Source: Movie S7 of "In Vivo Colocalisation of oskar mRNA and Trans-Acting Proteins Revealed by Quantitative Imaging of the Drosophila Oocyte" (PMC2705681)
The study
The authors inject molecular beacons (hairpin probes that become fluorescent on binding their target) into living Drosophila egg chambers, stages 7 to 10, and film and track native oskar mRNA by spinning-disk confocal microscopy. oskar mRNA is made in nurse cell nuclei and must pass through ring canals, the openings connecting nurse cells and oocyte.

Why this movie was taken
To look closely at oskar particles around one ring canal between a nurse cell (labelled, left) and the oocyte (labelled, right). One greyscale panel; bright signal is beacon fluorescence. Beacons, bound or unbound, also tend to be taken up by nuclei. The dashed line appears to mark the nurse cell-oocyte border; "RC" marks the ring canal. Numbers 1 to 4, circles and arrows are added to mark particles chosen for analysis. Dimming of picture and labels together at the end is probably an editing fade. Genotype (wild type or Staufen-GFP), frame interval, scale and whether frames are projections are not stated for this movie.

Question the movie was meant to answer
How do oskar particles near the ring canal behave over time, in position, size and shape?

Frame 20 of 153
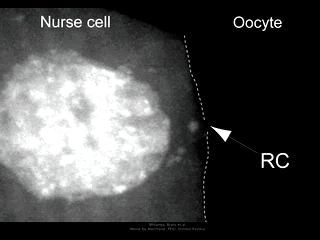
The nurse cell is supplying the oocyte with oskar mRNA, the posterior determinant that will later direct assembly of germ plasm. From other work, the polyploid nurse cell nuclei transcribe and splice oskar, and the exported mRNA is packaged with proteins into translationally silent particles. Dynein moving along microtubules is thought to carry these particles through actin-lined ring canals, after which kinesin-1 takes over in the oocyte. This experiment follows the native transcript at that gateway, asking how particles move, cluster or change shape there.

At this moment, several particles occupy the cytoplasm between nucleus and oocyte. The most distinct sits just on the nurse cell side of the ring canal, while smaller ones form a loose group nearer the nuclear edge. The larger spot may hold many transcripts or several unresolved particles, and its position alone does not show that it is about to cross. The nucleus is by far the brightest compartment, but because nuclei trap beacons, this cannot be read as oskar abundance; its darker pockets probably include nucleolar regions that exclude the probe. The oocyte shows no detectable signal, which may only mean that little beacon-bound mRNA has reached this plane, since unlabelled oskar would be invisible.

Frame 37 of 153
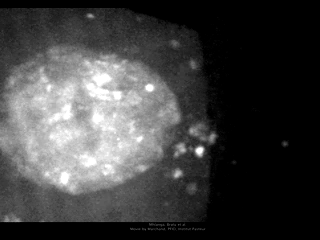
The nurse cell probably passes an oskar particle into the oocyte early in this interval, then crowds many more against the canal. The compact particle beside the canal disappears as a drawn-out one appears just across the border at the same level, which moves a little deeper and fades. The two are probably the same cargo, although the crossing takes a single step. The stillness before that is a held, annotated image, not paused transport.

Over the second half, clusters gather in the narrow cytoplasm between nucleus and canal, and one compact particle stays brightest. Dynein-driven delivery faster than passage could cause this queue, but a shift in focus could also reveal particles already there, since the nucleus changes outline and internal pattern too.

Inside the oocyte, a faint particle appears well beyond the border, stays drawn out for several frames with two ends briefly resolved, then rounds up and runs steadily deeper. Lasting this long, the elongation is more likely stretching or a pair separating than blur from fast movement, and the run suggests travel along a track. The dimmer nucleus may reflect bleaching or focus, so it does not demonstrate export.

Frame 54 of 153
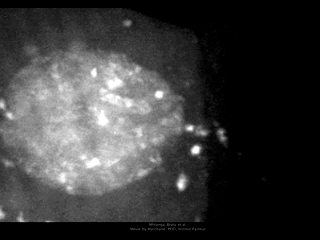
The nurse cell is passing oskar particles into the oocyte along one narrow route. A short row now runs from the nuclear edge across the border. The pair that includes particle 1, marked on the border itself, shifts a little deeper over successive frames and becomes a drawn-out double particle just inside the oocyte, so particle 1 has only just cleared the canal. Most of the interval is a held, annotated image, so its stillness says nothing about transport.

Particle 3 remains compact and bright beside the canal, barely shifting while the nuclear pattern moves toward the border. It is therefore not simply carried along with the nucleus, and may be tethered, stalled or briefly without a productive motor.

The crowd behind it has thinned to fewer, more distinct particles. A V-shaped cluster beside particle 3 closes up step by step into the compact oval particle now farther from the canal, suggesting that its parts draw together, although rotation through focus could look similar. The distant oocyte particle keeps moving away from the canal until it is lost from view, so some cargo travels well beyond the opening.

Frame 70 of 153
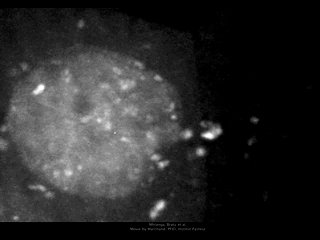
The nurse cell is delivering oskar into the oocyte through the canal. The drawn-out particle just inside the oocyte moves deeper, rounds up and fades, and is then probably the spot marked as particle 1 farther inside. It advances unevenly, with steps of similar size separated by near-pauses, which could reflect brief runs on microtubules between detachments. The last jump to the marked spot is the least certain link, because other faint particles lie nearby.

Behind it, the row at the nuclear edge gathers into irregular particle 2, which creeps across the border and now lies mostly on the oocyte side as a bright, curved cluster. The canal may be slowing and crowding the cargo, though several unresolved particles could make this shape. Another particle has taken up the place behind it.

Particle 3 stays put beside this traffic, favouring tethering or lack of productive transport over a general blockage; its late dimming may be focus or bleaching. The elongated particle farther away retreats from the canal, so nearby cargo is not simply swept through by flow. Two or three faint oocyte particles remain, but which is particle 1 is uncertain.

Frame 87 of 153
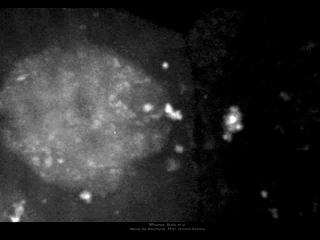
The oocyte takes in particle 2 together with the cargo behind it. The next particle catches up with particle 2 at the border, and by the held, annotated image it is the compact body attached to the looped mass on the oocyte side. The assembly then lengthens into a short chain, moves inward in a step and afterwards mostly sideways, and ends as a bright core with smaller lobes. This suggests loosely associated particles reorganising past the constriction, though rotation or focus could look similar.

More cargo follows. A bright particle from the nuclear edge advances over four successive frames to just inside the oocyte. Particle 3, last marked at the border, probably moves in beside it, and the two overlap into one dimming body that stays there. Its long wait was then a delay and not a permanent block, unless it was confused with a fainter neighbour that remains in the nurse cell.

The faint group containing particle 1 probably shifts along the border, opposite to particle 2's sideways drift, so no single flow carries all this cargo. A fresh, bent cluster at the nuclear edge suggests continued supply, though the nucleus's altered outline allows a focus change.

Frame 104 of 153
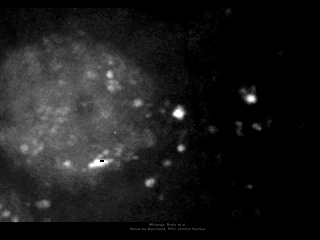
The nurse cell has gathered its fresh oskar cargo into one dense particle and is holding it just short of the canal. The bent cluster from the nuclear edge probably becomes compact particle 4: it rounds up, advances a short way, then barely moves, about one and a half of its own diameters from the opening. The nuclear margin draws back from it, so the nucleus is not pressing it in place; it may be waiting for a productive motor or facing an obstructed entry. A small companion fades without brightening particle 4, so merging is unproven.

In the oocyte, the cargo probably carrying particle 2 advances again, nearly as far as on entry, then stops going deeper and reshapes from a branched form to a compact core with faint lobes. A lobe separates and fades, and the main body loses well over half its brightness while particle 4 keeps its own. Bleaching alone cannot explain that, so the assembly is probably shedding particles or partly leaving focus.

A bright, elongated signal newly overlies the nuclear margin; with one sighting, it could be streaked cargo or a cluster entering focus, not evidence of export.

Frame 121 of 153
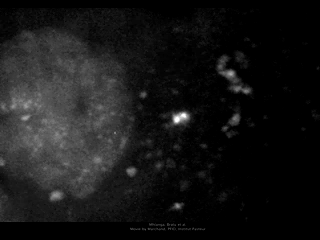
The nurse cell keeps feeding oskar cargo toward the canal, and a small particle gets through while what probably remains particle 4 still waits. The small particle sits at the border beside it, moves into the oocyte over several frames, then slows within a lower cluster close to the canal. A neighbour makes its exact track uncertain, but entry is evidently not blocked.

Particles string out from the nuclear edge, then a second, brighter group forms a row on the same approach. As that row disappears, a body as bright as particle 4 appears beside it, lies briefly apart, then rests against it as a second lobe. Particle 4 keeps its own brightness meanwhile, which favours arrival and docking without full fusion over a split. Convergence on one spot fits shared microtubule tracks leading to a bottleneck.

In the oocyte, the upper assembly, probably particle 2, drifts sideways and somewhat back toward the border. It dims, briefly compacts and opens into a branched chain, supporting loose association and undirected motion beyond the canal.

The streak at the nuclear margin compacts and shifts over the nucleus for several frames, so it was probably cargo passing above or below it, not sustained export.

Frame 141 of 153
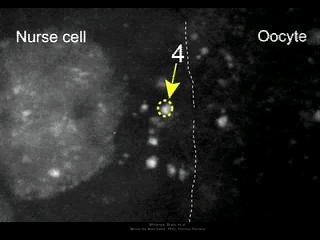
Particle 4 still has not entered the oocyte, and its oskar cargo has come apart instead of fusing. The two lobes stay in contact for a few frames, then one moves away toward the nucleus while the other, the marked particle, keeps most of its brightness. This supports docking without true merging. Other work found oskar granules in the oocyte to be solid-like bodies that touch without fusing [PMC9042795], and those meeting here on the nurse cell side behave similarly.

Particle 4 ends farther from the opening, at about twice its own diameter. The nuclear margin has withdrawn by a similar amount, but a dark pocket inside the nucleus keeps its place, so the nucleus probably changes outline or focal level and does not drag the cargo back bodily. Local movement of cytoplasm or reverse transport could cause the retreat.

Other cargo now forms a loose file beside particle 4, roughly parallel to the border, possibly spread along shared tracks and not queued directly at the opening.

In the oocyte, the upper branched assembly breaks into separate, fainter particles, while a lower cluster rounds up and stays near the canal. Oskar assemblies there seem to loosen or compact without sustained inward transport. The final stillness is a held image.

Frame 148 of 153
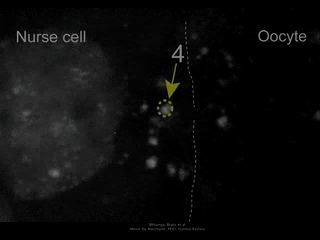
The oskar particles show no new behaviour here: nucleus, particle 4, its neighbours and the oocyte particles all keep the same positions and shapes while everything, labels included, darkens together. This is a held image fading out, so the loss of signal is not bleaching, mRNA decay or export, and the stillness is not stalled transport.

The last recorded state therefore stands, with particle 4 still in the nurse cell and other cargo still on both sides of the border. Across the movie, particle 2 and the cargo just behind it give the clearest cases of passage into the oocyte, particle 3 waited and then probably followed, and particle 4 was not seen to cross, so particles close to the same canal did not behave alike. Differences in motor engagement or microtubule access could probably explain that, but neither was labelled. Repeated lobing, rounding and separation favour loose, changeable assemblies, though focus changes remain an alternative. Whether particle 4 ever crossed is unknown.

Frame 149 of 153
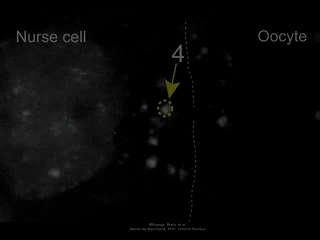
The egg chamber shows no new biology here: the nurse cell nucleus, particle 4 with its neighbouring oskar particles, and the particles inside the oocyte all keep the same positions and shapes. The nucleus and the faintest oocyte particles sink toward the background as the labels darken with them, so this is the continuing editing fade and says nothing about beacon release, mRNA loss or nuclear export.

The last recorded state is unchanged, with particle 4 on the nurse cell side and oskar cargo on both sides of the border. Because the image is held, it cannot show whether particle 4 was tethered, awaiting a motor or about to move.

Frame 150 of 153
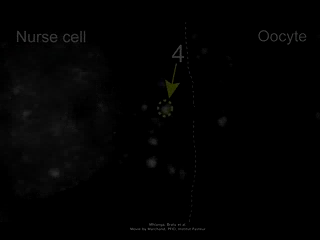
The nurse cell and oocyte show no new behaviour. Particle 4, the neighbouring oskar particles on the nurse cell side and the oocyte particles keep their positions and shapes as the held image fades further along with its labels. The slight softening of bright patches inside the nucleus is no larger than expected from compression at this low signal, so it does not show chromatin rearranging or oskar leaving the nucleus.

The last recorded state still holds, with particle 4 short of the border and oskar cargo on both sides. The nucleus keeps several discrete bright foci within its diffuse signal. These could include sites where nascent oskar transcripts bind beacon, since the polyploid nucleus carries many gene copies, but trapped probe could look the same and this movie cannot separate the two.

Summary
Nurse cells supply the oocyte with oskar mRNA. From other work, dynein brings oskar particles through ring canals and kinesin-1 takes over in the oocyte (PMC10202831); dynein also slides microtubules through the canals, sweeping cytoplasm along (PMC8896832). No motor was labelled here. The frame interval is unknown, so times are frame numbers.

At frame 20 a few particles lay between nucleus and canal and none was visible in the oocyte. One probably crossed at frames 26 to 28, and by 37 many had gathered at the canal while another ran deeper in the oocyte. Between 52 and 70 particle 1 moved inward and particle 2 reached the border as a curved cluster. From 71 to 85 particle 2, the particle behind it and a further one entered, and particle 3, after a long wait, probably followed. Particle 2 advanced again to frame 90, then stalled and kept changing shape. Particle 4 formed by 92, was joined by an equally bright body by 119, separated from it by 125, and remained in the nurse cell. A small particle passed it at about 113 to 118. From 133 the image is held and then fades.

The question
The movie answers this partly. Position varies between neighbours: particle 2 and its followers give the clearest passages (70 to 85), particle 1 a probable one (52 to 60), particle 3 a delayed, probable one (81 to 85), and particle 4 none (92 to 133). Movement comes in uneven steps with pauses: particle 2 stepped inward at 82 to 83 and 87 to 90, then stopped going deeper. Apparent size and shape also change on both sides of the canal: lobed cargo becomes compact, compact cargo opens into lobes or chains, and some separates. In a companion movie from the study, a large oskar mass at a ring canal spans the border and then appears as separate bodies beyond it, so reshaping there recurs. Speeds, true fusion and fission, and any squeezing by the canal remain unresolved, because particles overlap, leave focus and may be confused between sightings.

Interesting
1. The nuclear margin draws back gradually from about frame 84 to 132, far more than the border shifts, while a dark pocket inside the nucleus keeps its place. The nucleus may change shape, opening space for cargo, without moving as a whole. Low confidence, since a different focal level could do this. Test: image volumes with nuclear envelope and membrane markers.

2. Particles repeatedly gather at the nuclear edge facing the canal and approach it in rows (54, 68 to 72, 118). This could mean perinuclear assembly followed by travel on shared tracks. Moderate confidence in the pattern, low in the cause. Test: label microtubules and nuclear pores, then depolymerise microtubules or reduce dynein.

3. Particle 4 met a body of equal brightness, stayed in contact for several frames and parted with little change in its own brightness, so oskar particles may dock reversibly without mixing. This fits the solid-like oskar granules described in the oocyte (PMC9042795), here on the nurse cell side. Moderate confidence, since overlap could mimic it. Test: fast volumetric imaging of two differently tagged oskar transcripts, asking whether their signals mix.

